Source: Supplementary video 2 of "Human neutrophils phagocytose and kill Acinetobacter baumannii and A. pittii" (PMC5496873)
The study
The authors isolate neutrophils from the blood of healthy volunteers, add clinical or reference strains of Acinetobacter baumannii or A. pittii (about 100 bacteria per cell), and study the interaction by live imaging, immunofluorescence, electron microscopy and viability assays.

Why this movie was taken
It is one of two time-lapse films of living infected neutrophils. NucBlue (blue) stains DNA and was applied to show the multi-lobed neutrophil nuclei; the bacteria are seen in transmitted light. Layout: top left, transmitted light with NucBlue overlaid; top right, transmitted light alone; bottom left, NucBlue channel alone in grey (labelled DAPI); bottom right, empty. The printed acquisition clock runs from 0.1 to 92.5 min over 62 frames, about 1.5 min apart; it is not time since infection. The supplement says recording was between 2 and 3 h post-infection, which does not fully match the clock length. The strain is not stated and no scale bar is visible.

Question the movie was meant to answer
How do living neutrophils and the bacteria around them behave and interact over this period?

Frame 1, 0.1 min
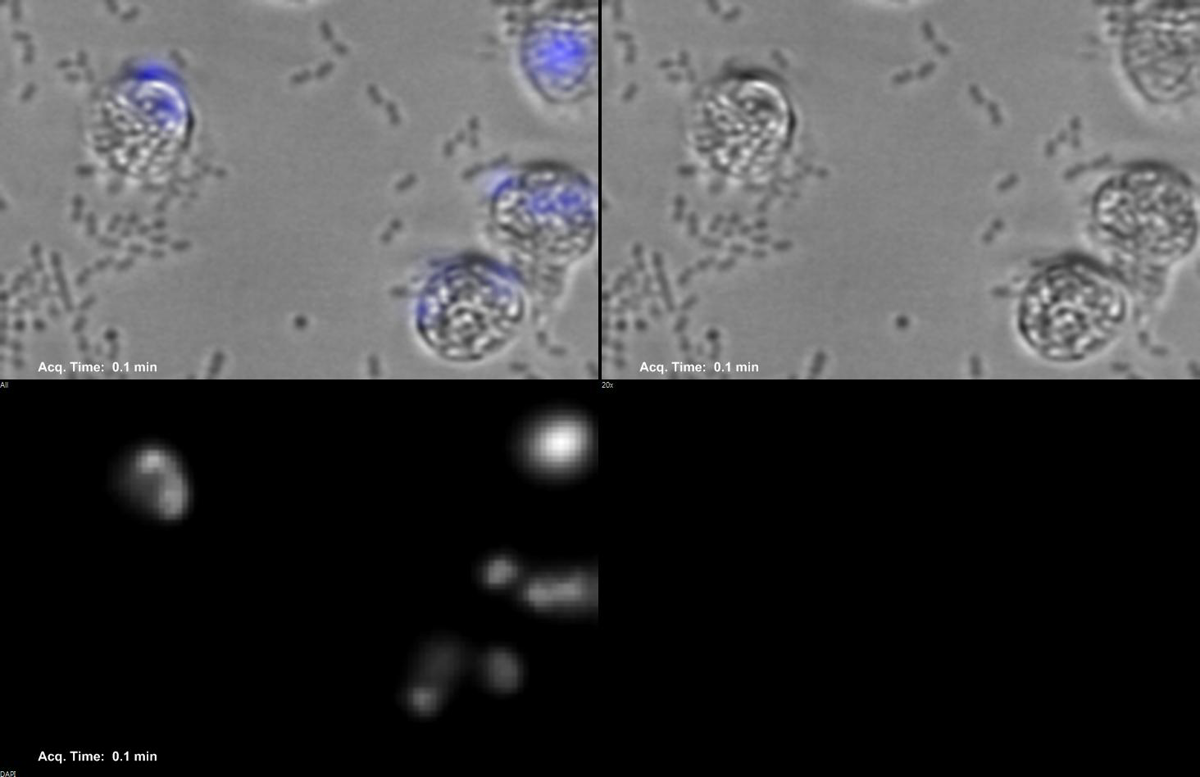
Neutrophils are short-lived hunters. In other work, they crawl with an actin-rich front, engulf opsonised microbes into phagosomes, and kill them with granule proteins and oxidants; some strong stimuli instead make them release their chromatin as extracellular traps (NETs). Acinetobacter is a non-flagellated Gram-negative coccobacillus, though some strains twitch using pili. The film asks which of these outcomes follows when the two share a dish: capture and killing, adhesion without uptake, neutrophil death, or bacterial growth.

At the start, four neutrophils lie among many short rods, often in pairs or short chains as expected of dividing Acinetobacter. The bacteria are still plentiful outside the cells, with a loose group beside the left-hand neutrophil and others touching cell margins. The neutrophils are mostly rounded and granular, with no clear leading edge, so they are either resting, occupied with bacteria or impaired; one frame cannot tell. Granules and ingested rods look alike in transmitted light, so uptake is not established. NucBlue shows separate or curved lobes in three cells, so their chromatin is still contained and not spread as NETs. The NucBlue image sits about a sixth of a cell width off the transmitted one, so lobes that seem to poke out of a cell may lie inside it. The upper right cell has one compact, brighter mass, which could be apoptotic condensation or simply overlapping lobes.

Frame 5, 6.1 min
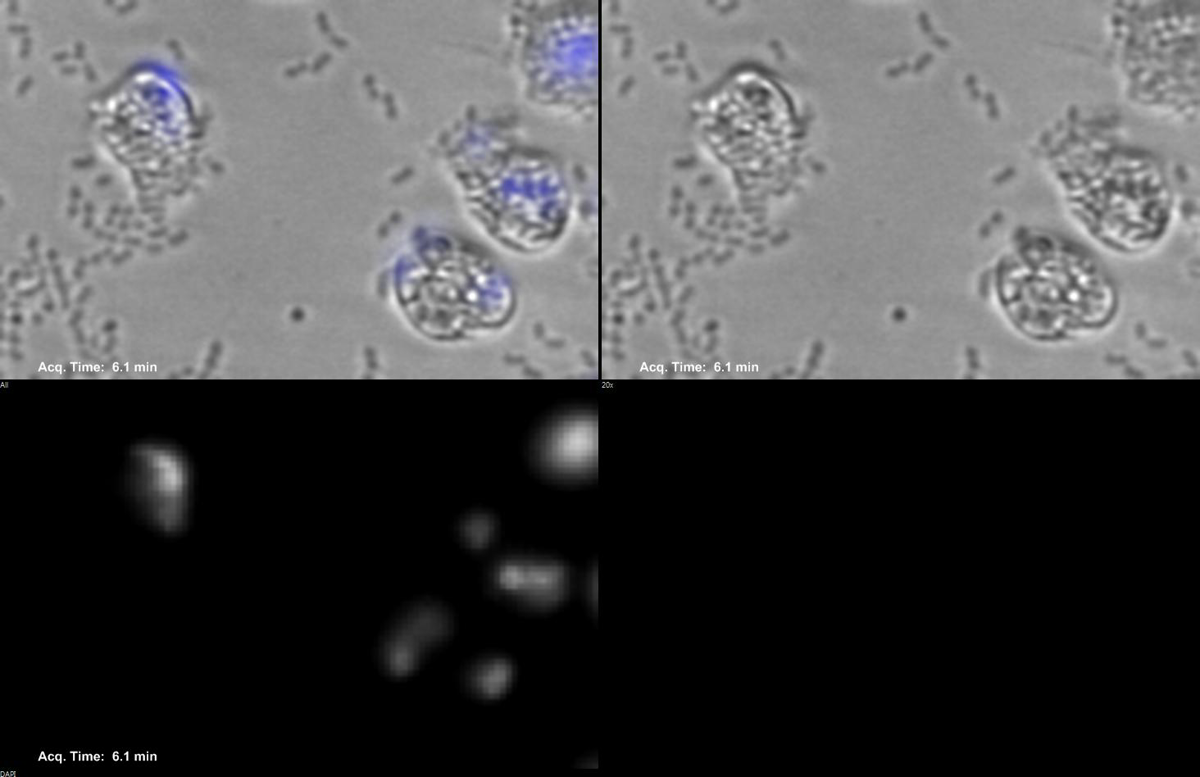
The neutrophils are alive and hunting, so the earlier worry that they might be resting or impaired no longer holds for three of them. The middle right cell withdraws a granular extension within the first 1.5 min (I missed it in the first note), then pushes a broad protrusion from its opposite side over a nearby bacterial cluster. One nuclear lobe travels into that protrusion, showing how a segmented nucleus deforms with the cell. The left cell extends a narrower process into its loose bacterial group in the last few minutes, while its nucleus stays at the far end. The lower cell shifts slightly and bulges, and its lobes move apart. The upper right cell also loses its smooth outline by 4.6 min and shows fine strands at its side, so it is probably changing shape too, which weakens the apoptosis reading of its compact NucBlue mass.

Actin assembly probably drives these protrusions, perhaps steered by bacterial products or by contact. Distant bacteria barely move, so the neutrophils are closing the gap. Engulfment is plausible but unproven, because covered rods may lie beneath the cell. Chromatin stays compact, with no sign of NETs.

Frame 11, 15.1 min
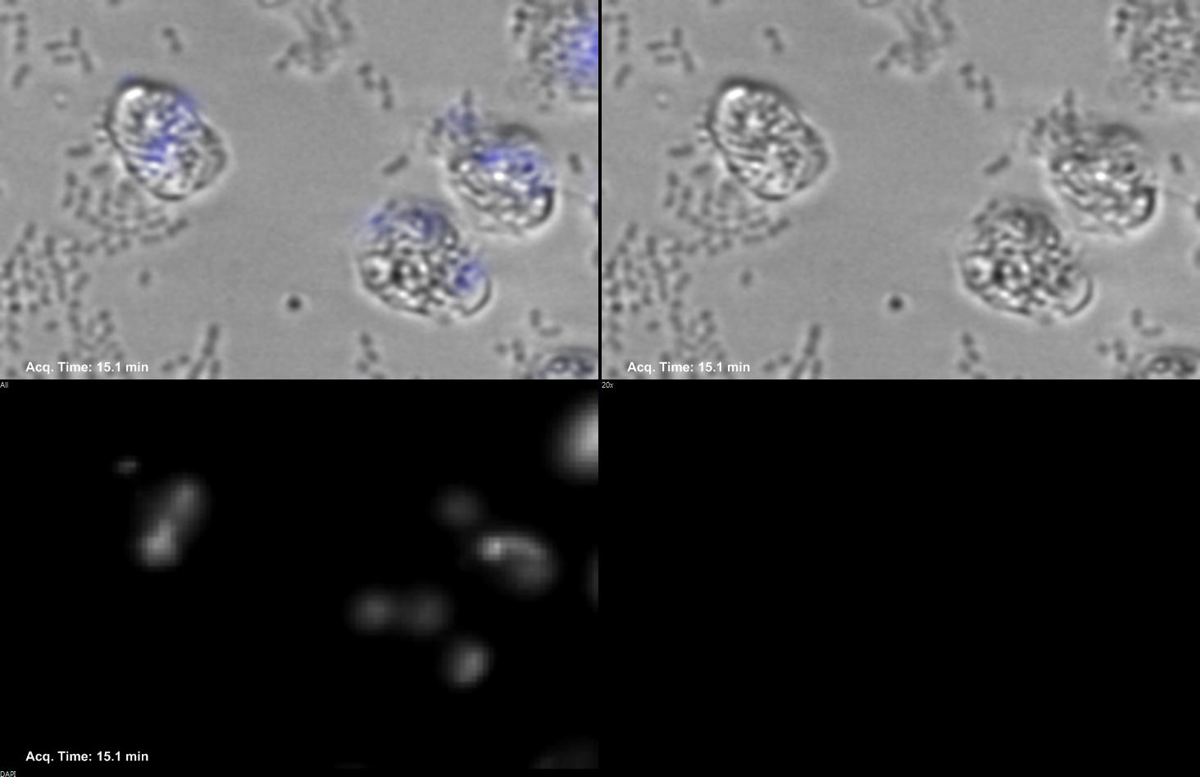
The neutrophils are advancing in steps: a protrusion goes out first, then the body and its stiffer nucleus follow. The left cell broadens the process it had sent into the bacterial group, then gathers into an oval by 15.1 min. Its nucleus has come forward from the rear, probably carried by actomyosin contraction. A faint NucBlue spot is left near its back edge, perhaps a trailing lobe or a DNA-containing fragment. Most of the bacterial group remains outside, so this cell has not cleared it.

The lower cell is quicker, pushing out a lobe at about 7.6 to 9.1 min and filling it by 10.6 min. Rods along that side are no longer visible, which fits uptake, though the cell may simply cover them. The middle right cell keeps its lobe-containing protrusion on its bacteria while its main nucleus bends into a hook.

From about 11 min a thin granular sheet enters from the edge of the field, between the left and right cells, and spreads over a zigzag chain of four dividing rods; it is probably the front of another neutrophil outside the view, and by 15.1 min most of the chain is covered. Uncovered rods keep growing: a free pair nearby has become four short rods by 9.1 min.

Chromatin remains confined. Another neutrophil appears at the lower right edge.

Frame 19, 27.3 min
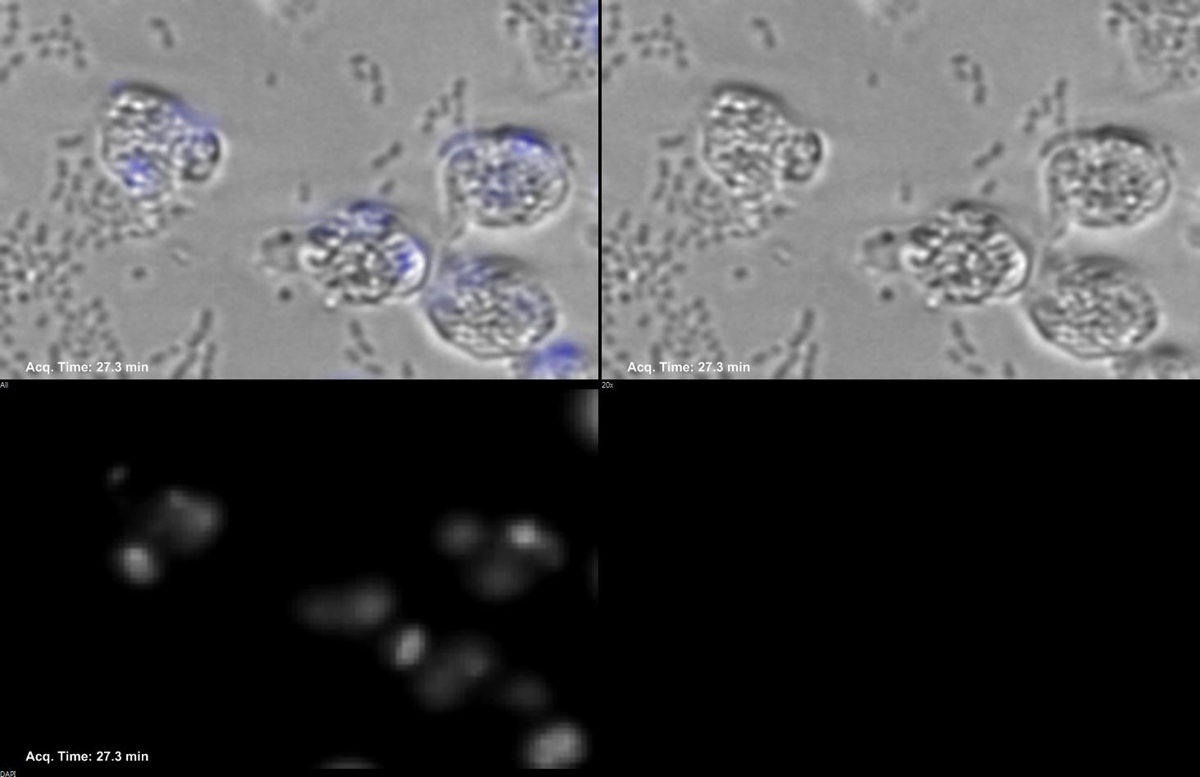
The neutrophils keep remodelling, but a protrusion does not always commit the cell to move. The left cell extends a process away from its bacterial group, longest near 21 min, then shortens it to a blunt knob by 27.3 min while its body stays put. That weakens my stepwise-advance account for this cell: competing actin fronts are probably pulling it different ways, and many rods remain outside.

The sheet at the field's edge gives the film's first good evidence of capture. It bunches the covered rods together near 18 min, then thins and draws back from about 23 min, and none of the four dividing rods is left where they had lain. Uptake by a neutrophil outside the view is likely, although rods dragged away on its surface would look the same.

The middle right cell draws in its protrusion and rounds up; its outlying lobe rejoins the main nucleus by about 20 min, then the lobes spread apart again. Rods remain beside it, so covering bacteria did not mean capturing all of them. The lower cell does travel, following a leftward front with one lobe at its rear. The upper right cell slides almost out of view, exposing packed rods.

The newcomer crawls in behind a ruffled front and reaches these two neighbours by 27.3 min. Attraction by neutrophil signals such as LTB4 is possible, but so is chance contact. A compact, NucBlue-bright object then appears behind it, perhaps a dying cell. No chromatin spreads as NETs.

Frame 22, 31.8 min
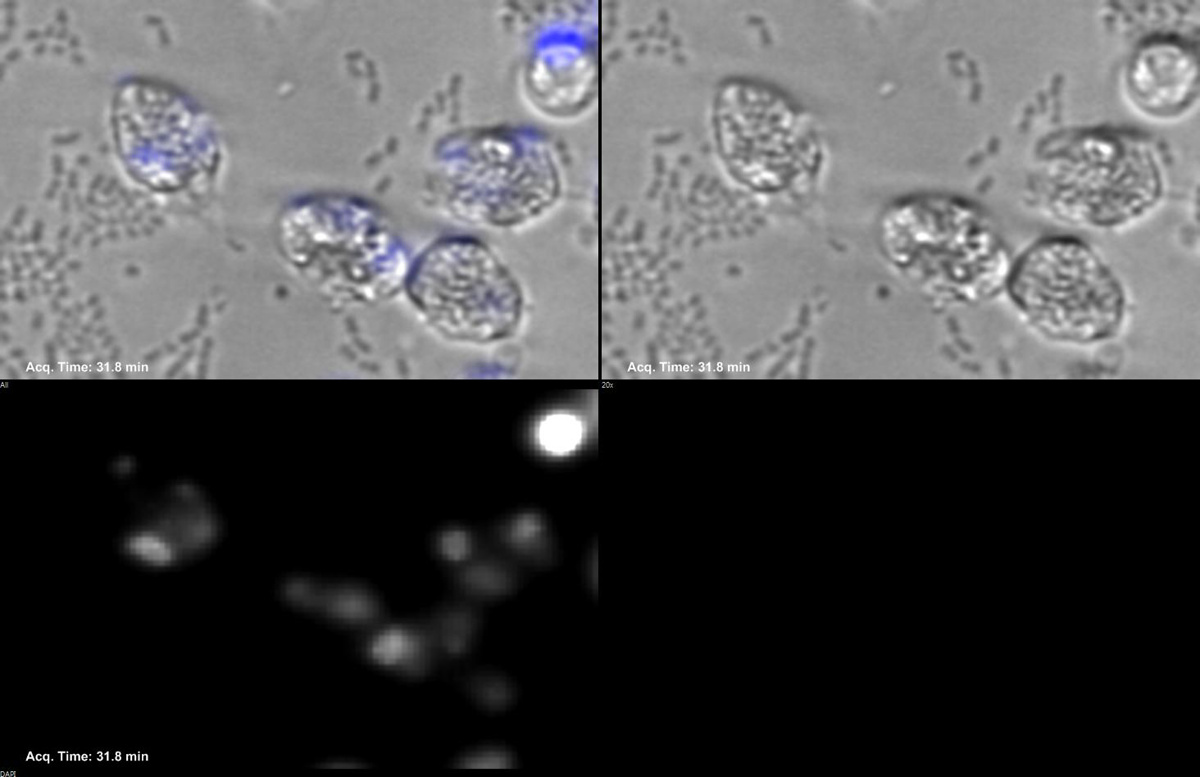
The crawling neutrophils keep moving while a very different cell drifts in. The lower cell fills its leftward front by 28.8 min and draws its lobes forward in a chain, so the stepwise model still suits this cell. The newcomer swings in against its rear, and they end in contact. The left cell absorbs its knob by 30.3 min, then puts fine processes out by 31.8 min, leaving its bacterial group largely uncleared. The middle right cell pushes a new front toward nearby rods; a refractile fold there could be a phagocytic cup or just a ruffle.

At 31.8 min a smooth, round cell with one intensely NucBlue-bright mass appears at the upper right. Condensed chromatin in an apoptotic cell is likely, though a lymphocyte is possible. It was absent 1.5 min earlier, so it probably floated in rather than died there. The bright object behind the newcomer is far dimmer and shifts with it, weakening my dying-cell guess. Chromatin still shows no NET-like spread.

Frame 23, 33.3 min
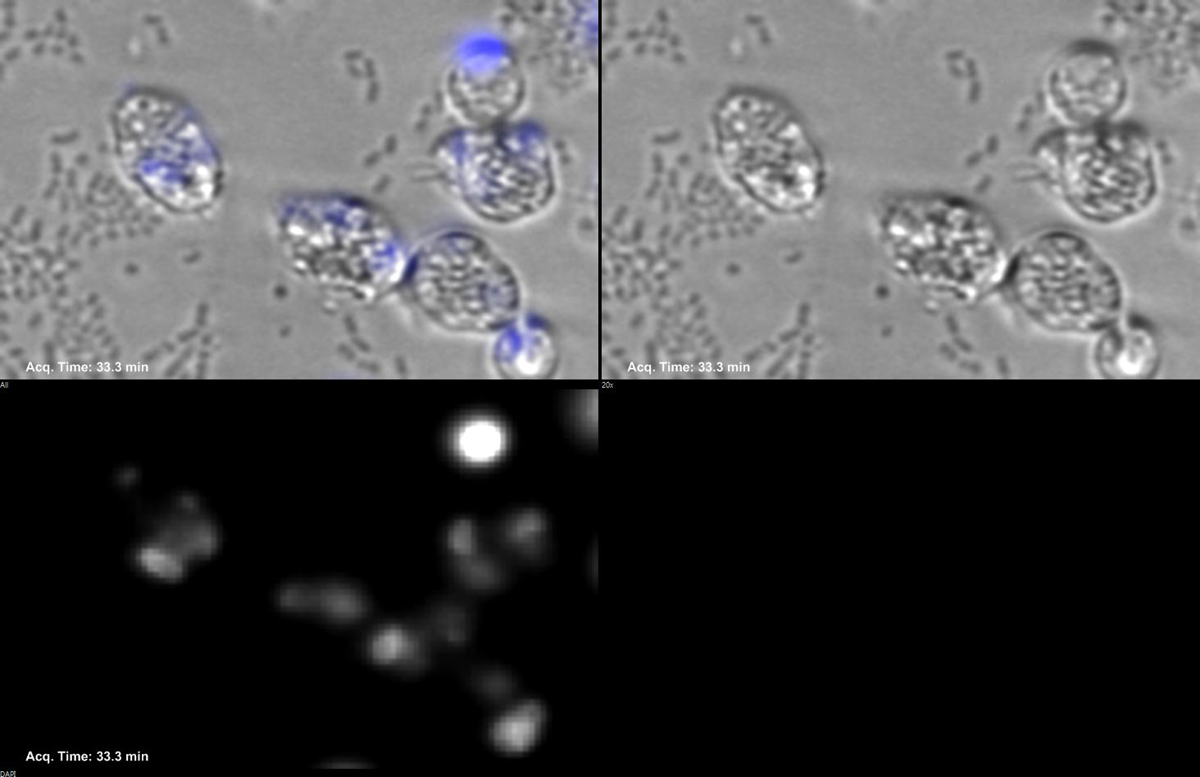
The neutrophils now gain a second kind of contact, with rounded bodies instead of bacteria. The smooth cell with intensely NucBlue-bright chromatin moves about one cell width in 1.5 min and ends against the middle right neutrophil. It shows no leading front, so it was probably drifting or pulled. Neutrophils can clear apoptotic neighbours in other work, but only touching is visible here.

Behind the newcomer, the DNA-containing object comes into view as a small, round, refractile body joined to it by a narrow neck. The newcomer barely moves while this body approaches, so a shortening tether is plausible. It could be a rounded, perhaps dying cell, or a DNA-containing piece of the newcomer's tail, so I dismissed the dying-cell idea too readily.

The left cell withdraws its fine processes and edges along its bacterial group; its small NucBlue spot travels with it, so it is attached or internal. The middle right cell's fold changes shape without proving uptake. Lobes in the crawling cells stay compact.

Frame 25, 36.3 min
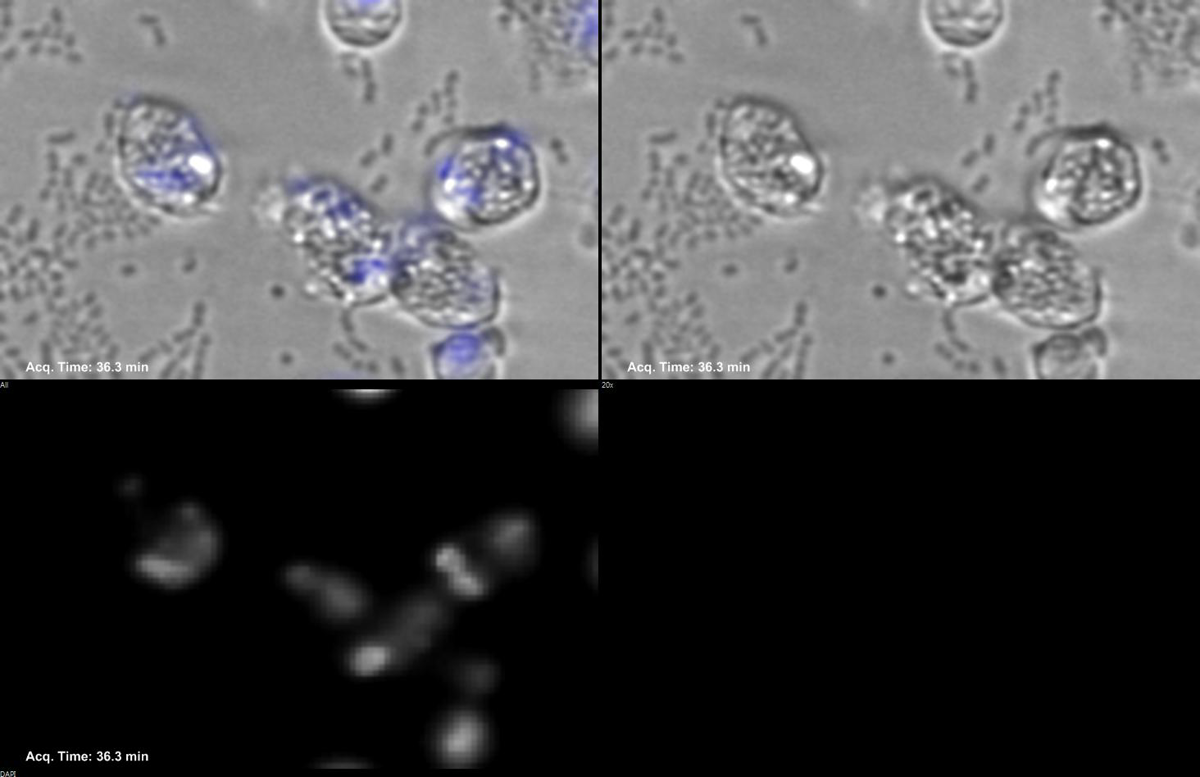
The neutrophils keep crawling, and the contacts with the rounded bodies prove changeable. The smooth cell with intensely NucBlue-bright chromatin leaves the middle right neutrophil within 1.5 min, more than one cell width, without a visible front. It was probably carried by flow and was neither held nor engulfed; it then settles at the edge of the field and is still there at 36.3 min. The middle right cell rounds up, its nearer lobes lining up as a bent chain, while rods remain outside it.

The small body behind the newcomer flattens into an irregular, granular shape at 34.8 min, then gathers beneath the newcomer with a short process at its side. Its NucBlue mass stays single and compact. This favours a living, motile cell over my fragment or dying-cell readings, though passive towing could contribute.

The lower cell bulges forward, then bears a hazy ruffle. Its rear lobe and the newcomer's nucleus appear almost continuous, more likely through close overlap than fusion. The left cell withdraws a brief fringe and develops a refractile spot, perhaps a vacuole or fold, beside its crescent-shaped nucleus. No NET-like spread appears.

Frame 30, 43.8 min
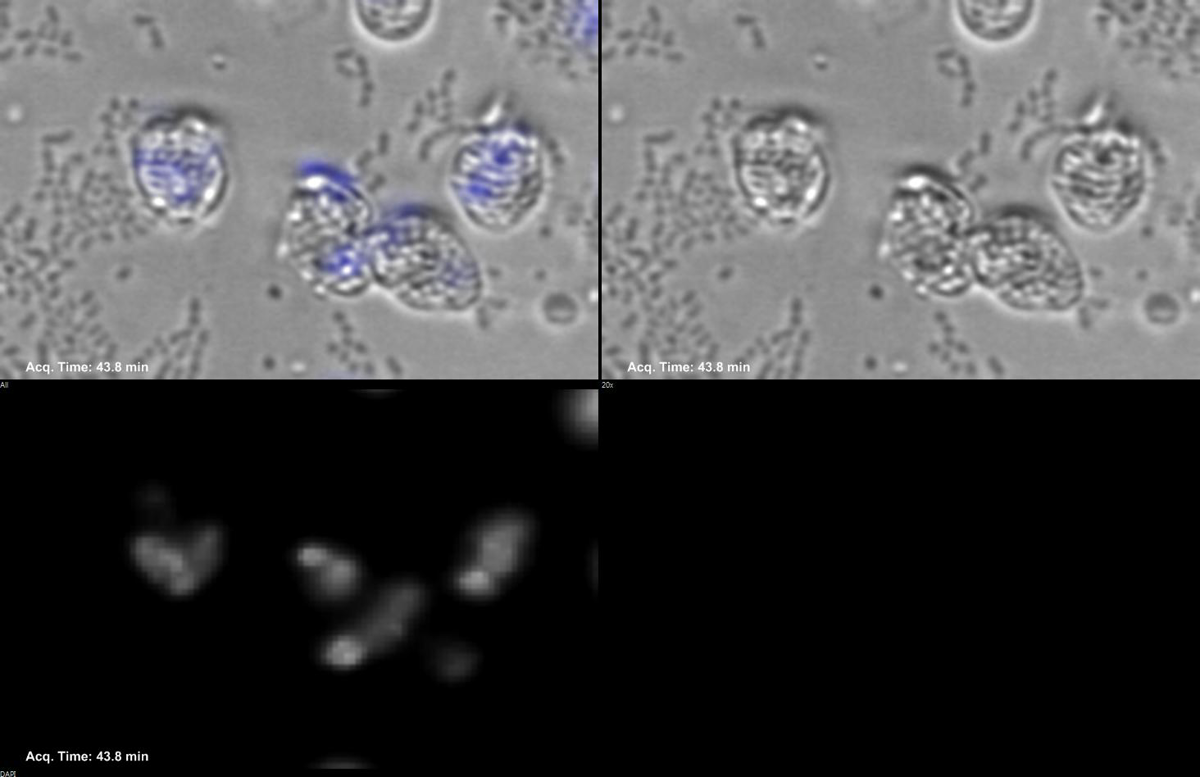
The neutrophils keep changing shape with little net travel, and the small body beneath the newcomer turns out to be free. It is irregular at 37.8 min, but by 39.3 min it lies away from the newcomer as a smooth sphere with a small knob. At 40.8 min the knob has parted from it and stays nearby as a separate little sphere without NucBlue, while the DNA-containing part leaves the field by about 42 min. That speed without a visible front suggests drifting, so I overstated the case for a motile cell; shedding a DNA-free fragment fits a loosely attached, perhaps dying cell.

The lower cell repeatedly narrows and broadens its front. One lobe sits near the tip, separates from the lobe behind it, then draws close again by 43.8 min as the front shortens, as expected of a nucleus joined by flexible links. Its contact with the newcomer persists, with a clear boundary against fusion.

The left cell loses its refractile spot by about 39 min, favouring a fold over a lasting vacuole. It extends a short tail, then rounds up, while its crescent nucleus folds into a V. Many rods remain outside, and chromatin stays confined. The other round cell still sits at the field's edge.

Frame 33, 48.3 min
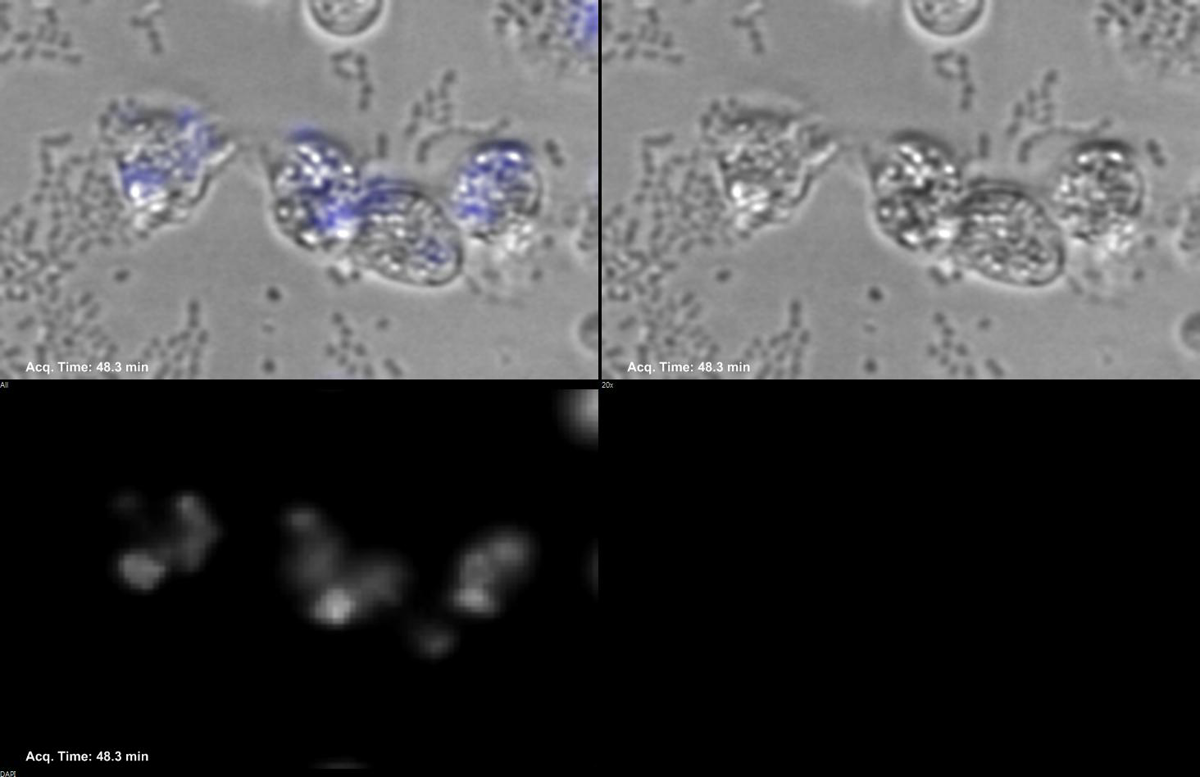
The neutrophils switch from rounding up to spreading again, and two of them now travel as a pair. The lower cell and newcomer shift together toward the left cell while nearby rods stay put. Two or three rods come into view at the margin the pair has just vacated, so these cells had covered some bacteria without keeping them. The lower cell's two front lobes stretch into a longer chain, so its nucleus probably deforms as the front pulls ahead. Shared attraction could explain this, but so could one cell dragging the other.

The left cell flattens by 46.8 min, then sends a pleated, pointed process toward that pair. Its folded nucleus opens into two masses, one beside the bacteria and the other toward the new process, consistent with competing fronts.

The middle right cell throws a refractile fold over the curved chain of rods at 46.8 min, then withdraws it by 48.3 min and ruffles on its opposite side. The chain remains, so this sweep captured few or none of those rods. Chromatin is still confined to lobes.

